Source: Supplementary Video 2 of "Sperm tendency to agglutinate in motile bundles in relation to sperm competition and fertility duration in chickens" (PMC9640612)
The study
The authors compare semen from two Egyptian chicken strains, Sharkasi (naked neck) and Dandarawi (normally feathered). They examine how far sperm tend to agglutinate, along with sperm speed and size, and ask how this relates to sperm competition and to how long hens stay fertile after insemination.

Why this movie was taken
It is part of the basic description of Sharkasi sperm in a dynamic environment, as opposed to a static drop under a cover slip. According to the methods, semen diluted 1:1 was loaded into a microfluidic slide with fluid flow generated by hydrostatic pressure, and filmed by phase contrast on an inverted microscope. There is no stain or fluorescent marker. It is a single greyscale panel with black bars above and below. A related still figure used a 200 µm wide, 20 µm high channel at ×400; whether this movie has the same settings is not stated. No clock or scale bar is visible in the frames supplied, and frame timing and flow direction are not given for this movie.

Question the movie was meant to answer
How do Sharkasi sperm arrange themselves and move, relative to one another and to their surroundings, in a dynamic fluid environment?

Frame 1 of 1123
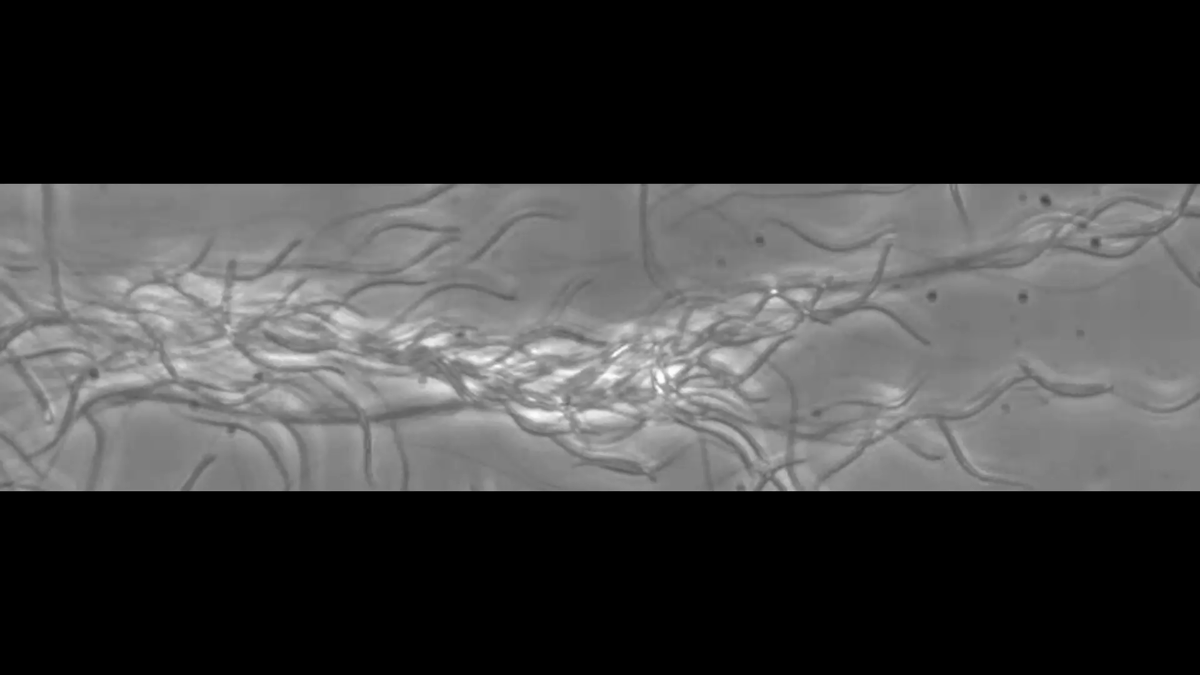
These are Sharkasi rooster sperm, threadlike cells with a slim, slightly curved head, a short mitochondria-bearing midpiece and a long flagellum whose travelling bends drive the cell forward. In the hen, sperm must move through oviduct fluid and reach the sperm storage tubules near the uterovaginal junction, where retention, probably against an outward fluid current, sustains fertility for days to weeks. The movie asks whether these sperm act singly or bind and move as groups when the fluid around them flows.

At the start, the sperm are already heavily associated. Many cells lie roughly parallel in a dense, braided strand running along the field, and it splits at one end into thinner strands of a few cells that bridge otherwise sparse fluid. The bright gaps within the strand are probably phase halos where cells crowd and overlap in depth. Along its margins, dark, curved cell portions, probably heads, splay outward, so many cells seem anchored along part of their length while the rest stays free. A few cells lie apart.

This arrangement fits agglutination, but a single frame cannot separate adhesion from entanglement, alignment by flow or trapping in seminal material. Nor does it show whether the flagella are beating; coordinated motion and persistent contacts will be the test.

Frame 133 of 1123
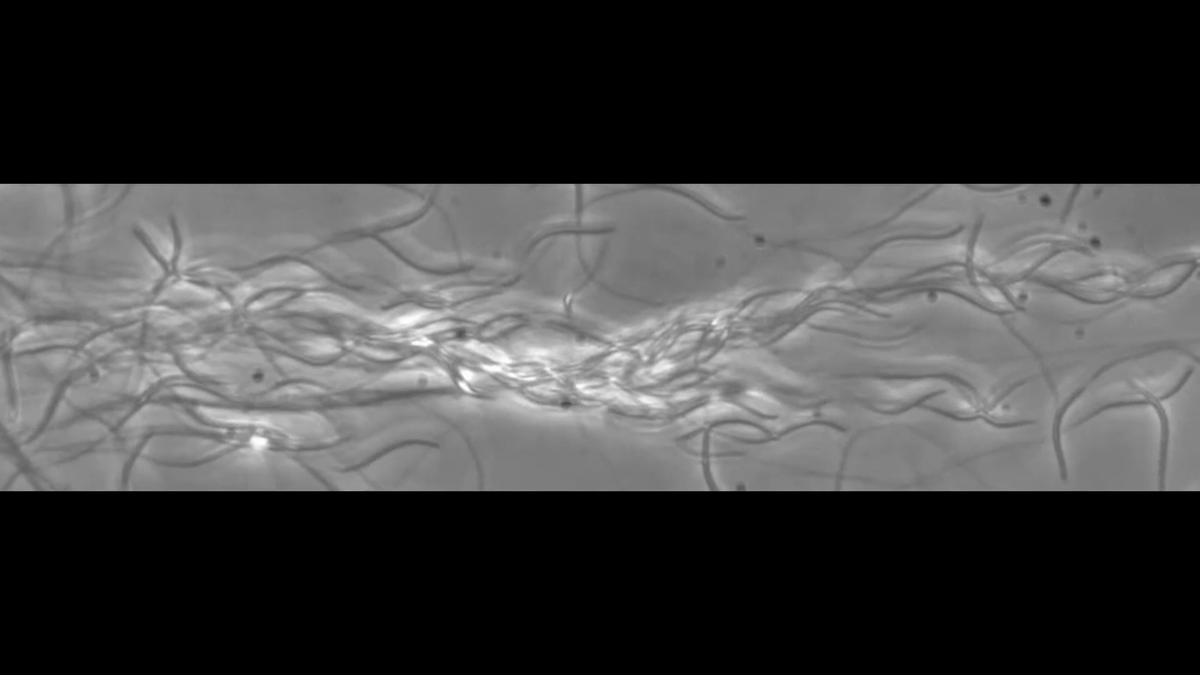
The sperm are active within a strand that itself stays put: its membership or internal arrangement changes continually while its course and its narrow, dense waist persist. Bends pass along the free cells at the margins, as expected of beating flagella. In open fluid beside the lower branch, a lone cell travels toward the far end with its blunt, dark end, probably the head, in front and a faint flagellum behind, covering about a third of that dark portion's length in some twenty frames. Such head-first travel fits swimming, although flow could add to it or oppose it.

Some cells and contacts hold. An arched cell off the upper margin bends in nearly the same place over the later half, its free end toward the branches, so it is probably tethered by its tail. A straight, thick bundle along one flank and an oblique bundle at the waist also keep their places, and a V-shaped pair keeps its junction over the later part of the interval. The upper thin branch gains cells that interweave in wavy, parallel paths, while the lower one breaks up and re-forms around small radiating clusters.

Transient binding to a few stable sites would explain this, but sliding, exchange and entanglement remain open. The fixed specks give no measure of flow.

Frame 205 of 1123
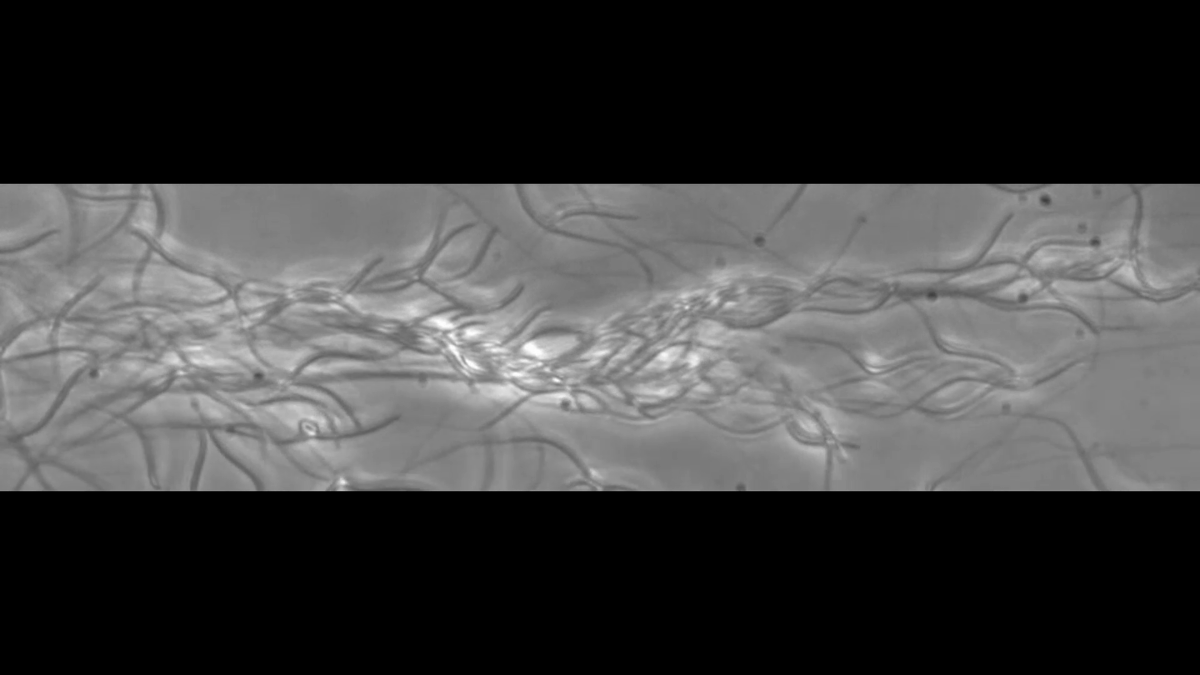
The sperm strand keeps its course and narrow waist while groups within it open, shift and regroup, so its persistence looks collective rather than dependent on fixed partners. Just beyond the waist, interwoven cells loosen into separate bundles; one slim group of roughly parallel cells projects from the upper margin, then is gone as the cells close back into a braid. Brief side-to-side adhesion between beating cells could do this, though entanglement remains possible. The straight flank bundle persists, but the V-shaped pair finally loses its junction, so that contact was temporary.

Several groups creep from the dense end toward the branches while the specks stay fixed: a looped sperm, a small cluster below the strand and an arched cell in open fluid, the looped one slowest. Most free, dark ends along the margins also point toward the branches, so this creep could be head-first swimming, towing by attached swimmers or slow flow; nothing in view marks the fluid itself. In similar channels, Sharkasi bundles mostly swam against the flow [PMC9338266], so direction of travel alone does not give flow direction. The strand holds its place meanwhile, probably through attachment.

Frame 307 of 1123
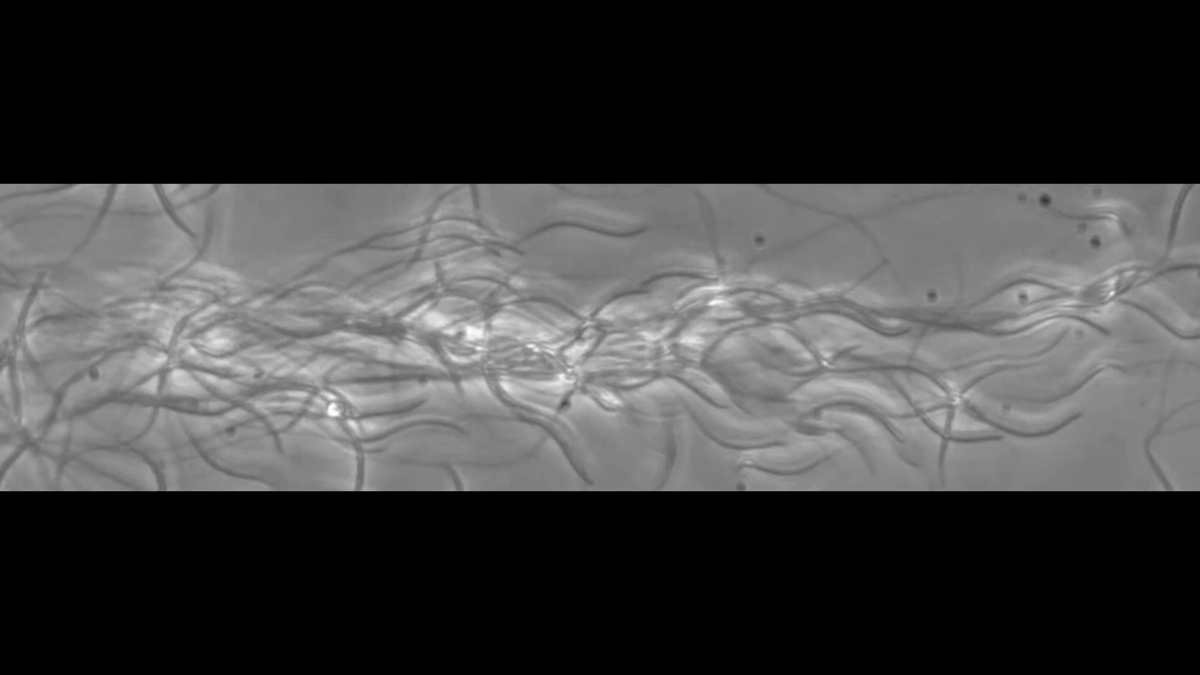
The sperm are loosening the strand into overlapping groups, so even its narrow waist, steady until now, is a temporary arrangement. Long, nearly parallel cells first arch away from the upper margin. By the end the waist is broader, and the tight braid just beyond it has opened into separate bundles with nested, wavy cells along the lower margin. Beating probably pulls weak side contacts apart, while similar curvature among neighbours suggests local alignment. Changing flow or depth could contribute.

Some contacts outlast this loosening. The thin upper branch and, more faintly, the straight flank bundle persist. In the lower branch, cells radiate from a bright junction that holds over the later views while creeping in the earlier drift direction, so a group can apparently move without coming apart.

The looped sperm first creeps the same way, then stalls among neighbouring cells. Steady passive flow therefore cannot alone explain its movement; capture by neighbours or the surface, or slowing flow, could.

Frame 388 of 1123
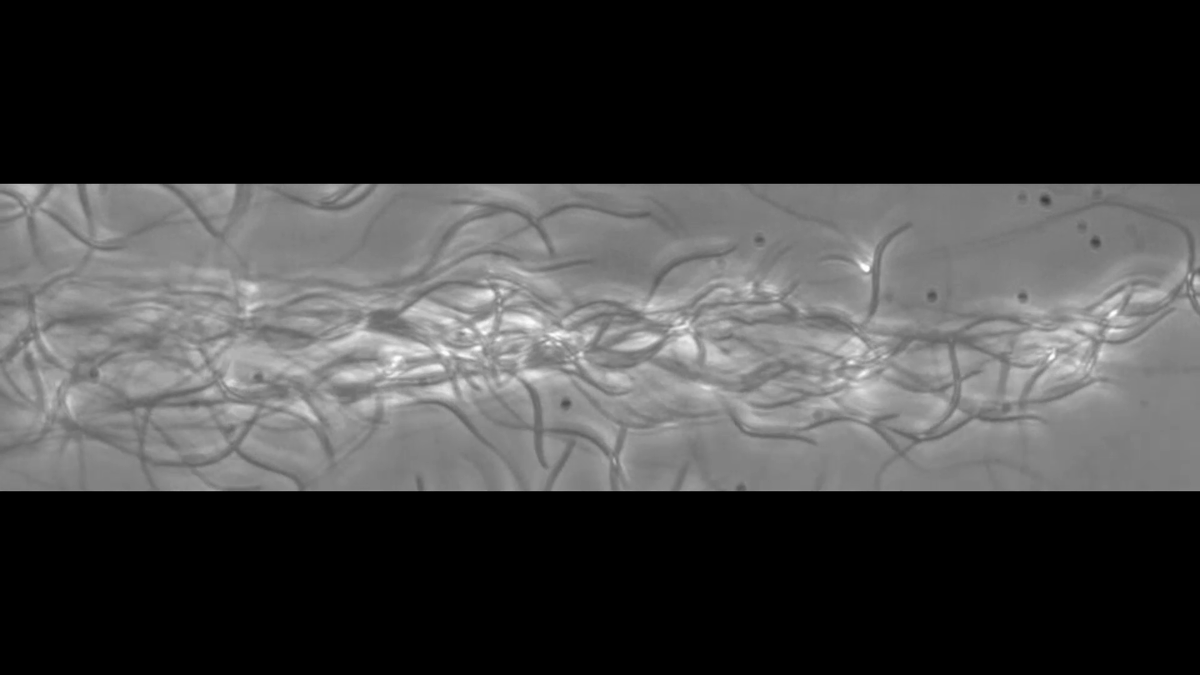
The sperm now combine a long-lived contact with continual recruitment and rearrangement. Inside the dense strand, one dark knot holds nearly still throughout, with cells fanning from it toward the branches. It is probably a surface attachment or several tightly bound cells, since loose entanglement should shift more.

Other groups travel. The bright cluster on the lower margin creeps toward the branches, swinging outward and back as its cells bend, then becomes hard to separate from a parallel bundle at the strand's edge. A hooked sperm above the strand advances the same way, faster than the cluster, and meets a second cell at a bright junction. Meanwhile the arched cell off the upper margin bends in open fluid but hardly advances. Neighbours in the same fluid thus move at very different rates, so attachment must hold some of them; whether swimming or flow moves the others cannot be told.

Nested cells on the upper margin arch out together, then flatten back. Cells between the two branches interweave, partly rejoining them, so the earlier loosening was reversible. Brief side-to-side adhesion still fits, but entanglement is not excluded.

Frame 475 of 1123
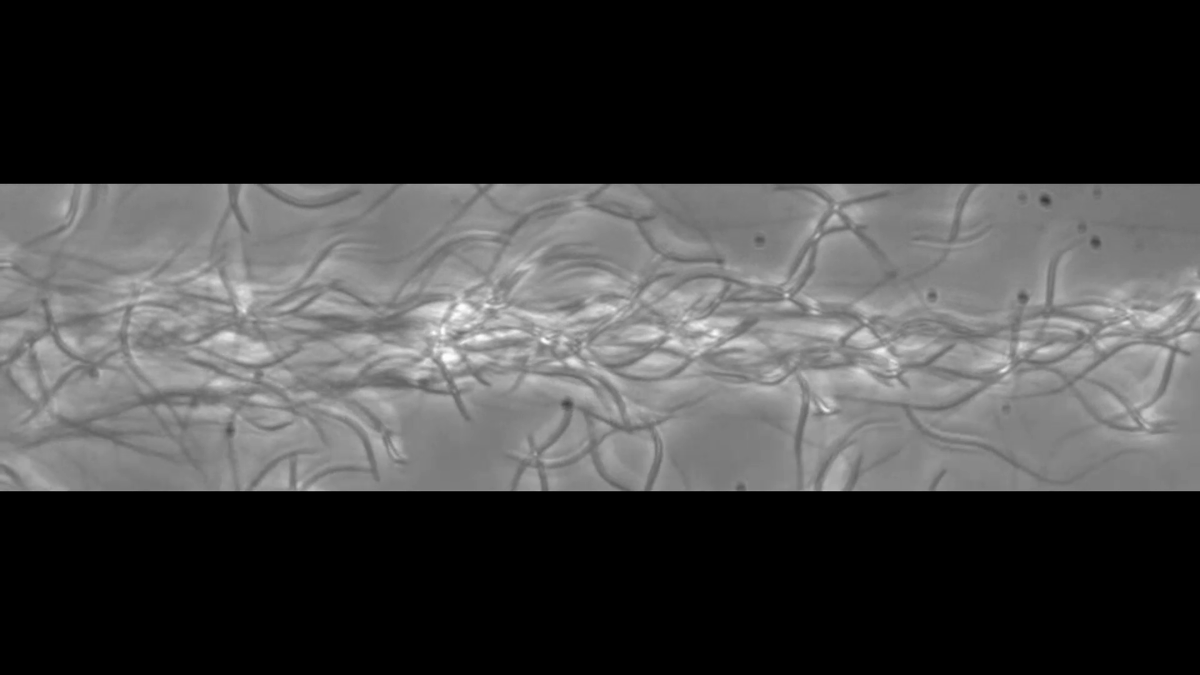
The sperm undo one of their most lasting contacts while another takes hold beside it, so the strand outlives even its strong junctions. The dark knot stays in place with an arched bundle fanning from it for roughly the first two-thirds of the interval, then thins into a diffuse band. This weakens my reading of it as a fixed surface attachment; reversible crowding or binding fits better, though cells shifting in depth could also fade it. Nearby, cells crossing the strand steeply form a junction that holds almost still through the later views.

On the upper margin, sperm project in a slim chain, and by the end a crossed group links back to the margin. The hooked pair keeps its bright junction for about two-thirds of the interval, reorienting as it creeps toward the branches, then can no longer be identified.

Farther along, interweaving cells partly close the gap between branches into a more continuous braid. Beating probably both breaks contacts and brings new partners together, but adhesion and entanglement remain hard to separate.

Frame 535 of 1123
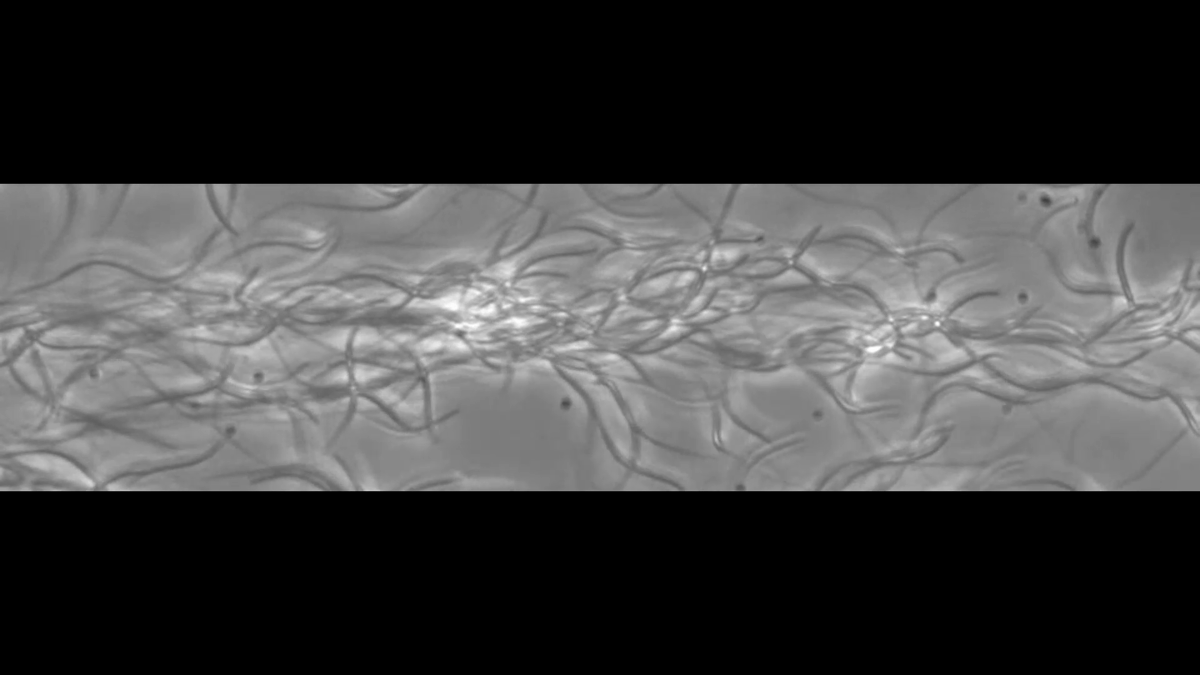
The sperm keep several group contacts while continually reshuffling the cells around them, so the strand now looks like loose bundles joined at a few longer-lived nodes. At the waist, a compact junction, probably the one formed earlier by steeply crossing cells, survives throughout and creeps slightly toward the branches. A yielding contact between cells explains this better than rigid attachment to the channel. Just on its dense side, cells crowd again into a dark band where the knot had thinned, so that site gathers cells a second time. A radiating group on the lower flank of the dense end barely moves from early in the interval onward, so it may be attached to the surface.

Beyond the waist, interwoven cells lift away from the main strand as an oblique braid whose junctions last through the later views. Farther along, branch cells converge into a tight knot. At the corner below the dense end, further cells begin to enter.

Flagellar beating probably bends the free portions while nearby contacts hold. Such lasting nodes favour adhesion, although entanglement could also trap changing partners.

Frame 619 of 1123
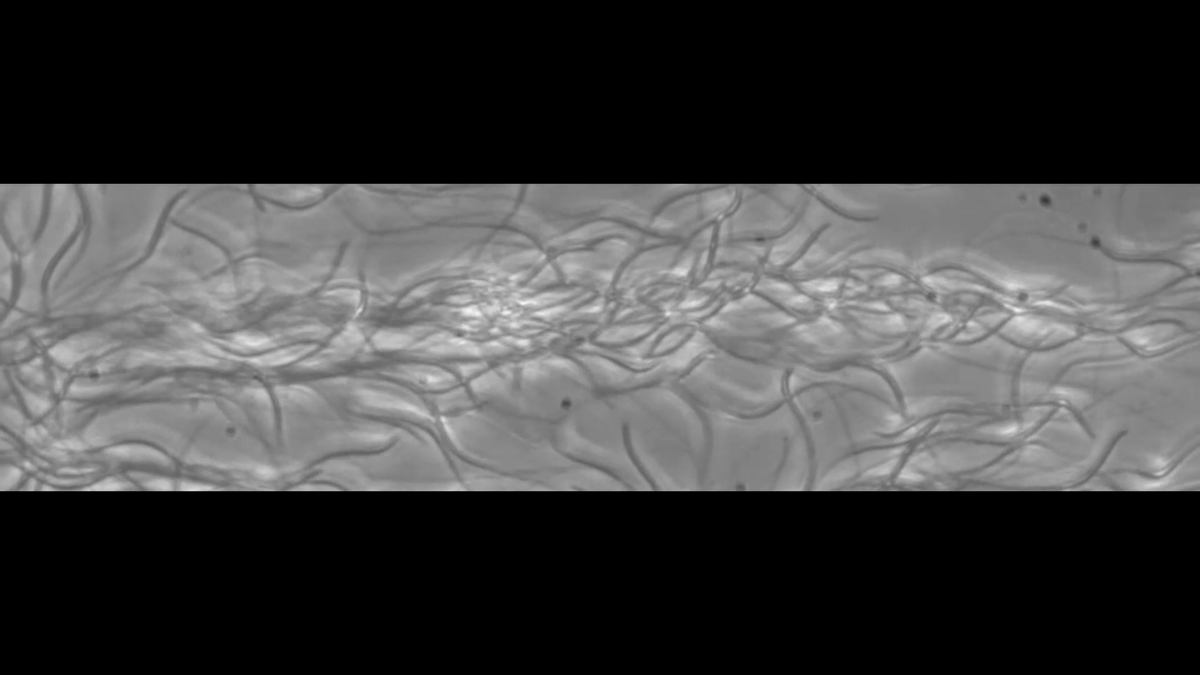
A new group of sperm enters the scene along the lower edge, beside the dense end, while the first strand reopens its tight knot. The newcomers arrive already interwoven, as a band of wavy, side-by-side cells that lengthens toward the far end through the second half of the interval. They therefore associate before reaching the main strand.

In the branches, the knot stays compact for about the first half, then spreads into a braid of lens-shaped gaps bounded by wavy, roughly parallel cells. Neighbours still touch at intervals, as expected if beating separates weak side contacts without dispersing the group. Below it, what appears to be one steep cell hangs from the strand's edge, creeping toward the far end with its upper contact intact. It reaches cells in the open fluid, briefly linking the two groups, then is lost from view as clear fluid separates them. Those lower cells cross and gather into a loose bundle of their own.

Near the dense end, the radiating group that I thought might be surface-attached disperses midway as newcomers pass, weakening that reading. The waist and a steep group on the upper margin stay roughly in place. Reversible adhesion remains likely, although entanglement or shared flow could also align these cells.

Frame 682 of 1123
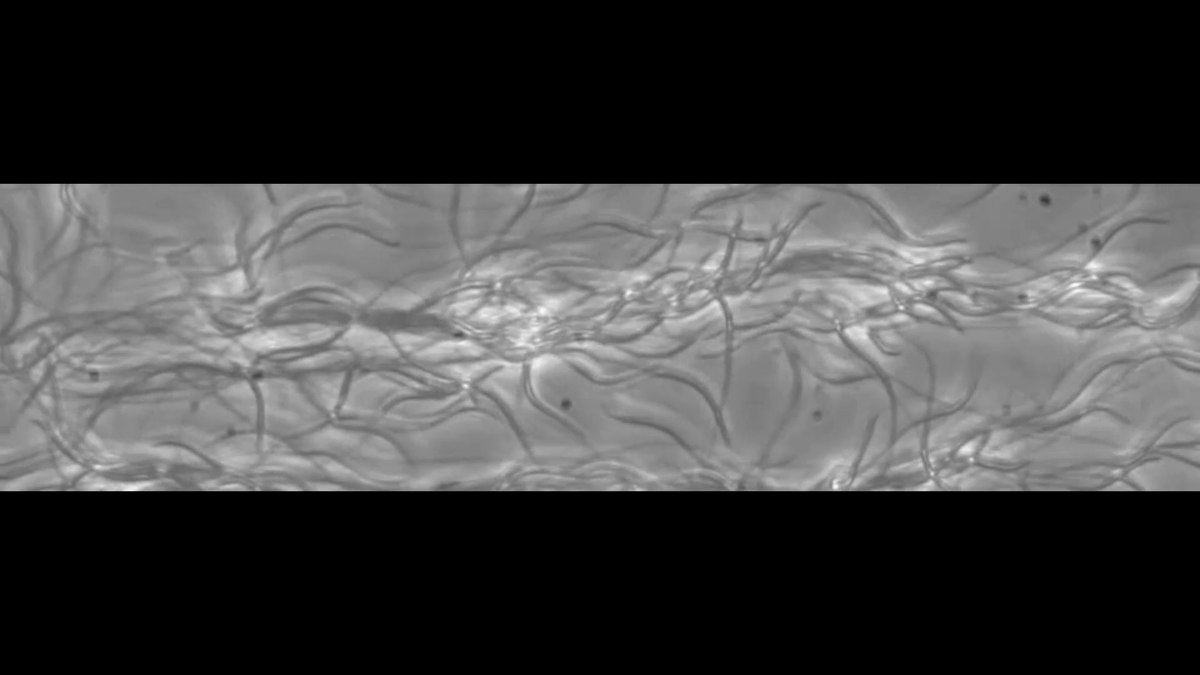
The sperm along the lower edge now form a nearly continuous second band, running beside the main strand across clear fluid. The interwoven newcomers extend from the dense end toward the loose bundle already lying farther along, and the whole band travels toward the far end while the main strand keeps its place. Two bundles can thus move independently in the same channel, so attachment probably restrains the first.

In the main strand, nearly parallel cells at the dense side of the waist draw together into a more compact dark band, and others gather late along the upper edge of the braid beyond it. The waist junction persists.

In the branches, what is probably one steep cell bridges two bundles, then leans toward the far end as the upper bundle arches outward. Its lower contact holds nearly still through three views, then the bridge disappears. A contact that acts as a pivot before giving way suggests adhesion of limited strength, with beating and perhaps flow pulling on it.

On the lower flank, a cell hangs beside a fixed speck throughout, its free portion swinging. Unless successive cells took that place, this favours local tethering to trapped material or the surface.

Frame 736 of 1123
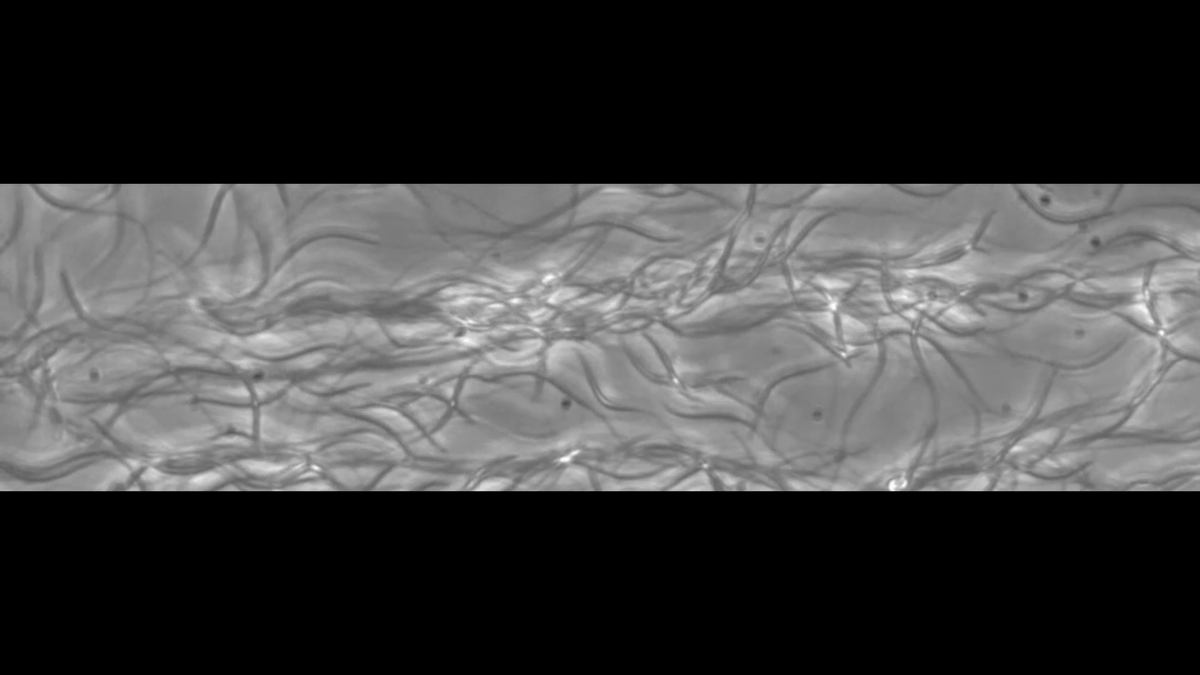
The sperm link their two strands: near the far end, cells from the thin branch reach across open fluid to the leading part of the band along the lower edge. The branch's tight, wavy bundle first opens into a lattice of crossing cells. A steep cell, apparently the same one over the later views, then spans the gap, and by the end a bright junction marks its meeting with the lower cells. It shifts slightly toward the dense end, against the general drift, while a small looped cluster at the tail of a compact parallel bundle in the lower band moves steadily toward the far end. Opposite movements make uniform flow insufficient; swimming or pulling by beating neighbours probably contributes, and the bundle ahead may be towing the looped cells.

Farther back, cells fan from the branch into open fluid, while the compact dark bundle beside the waist persists. The cell beside the fixed speck still swings from nearly the same place, strengthening the case for local tethering there. Reversible adhesion could join groups this way, but crossing or entanglement could also produce the bridge.

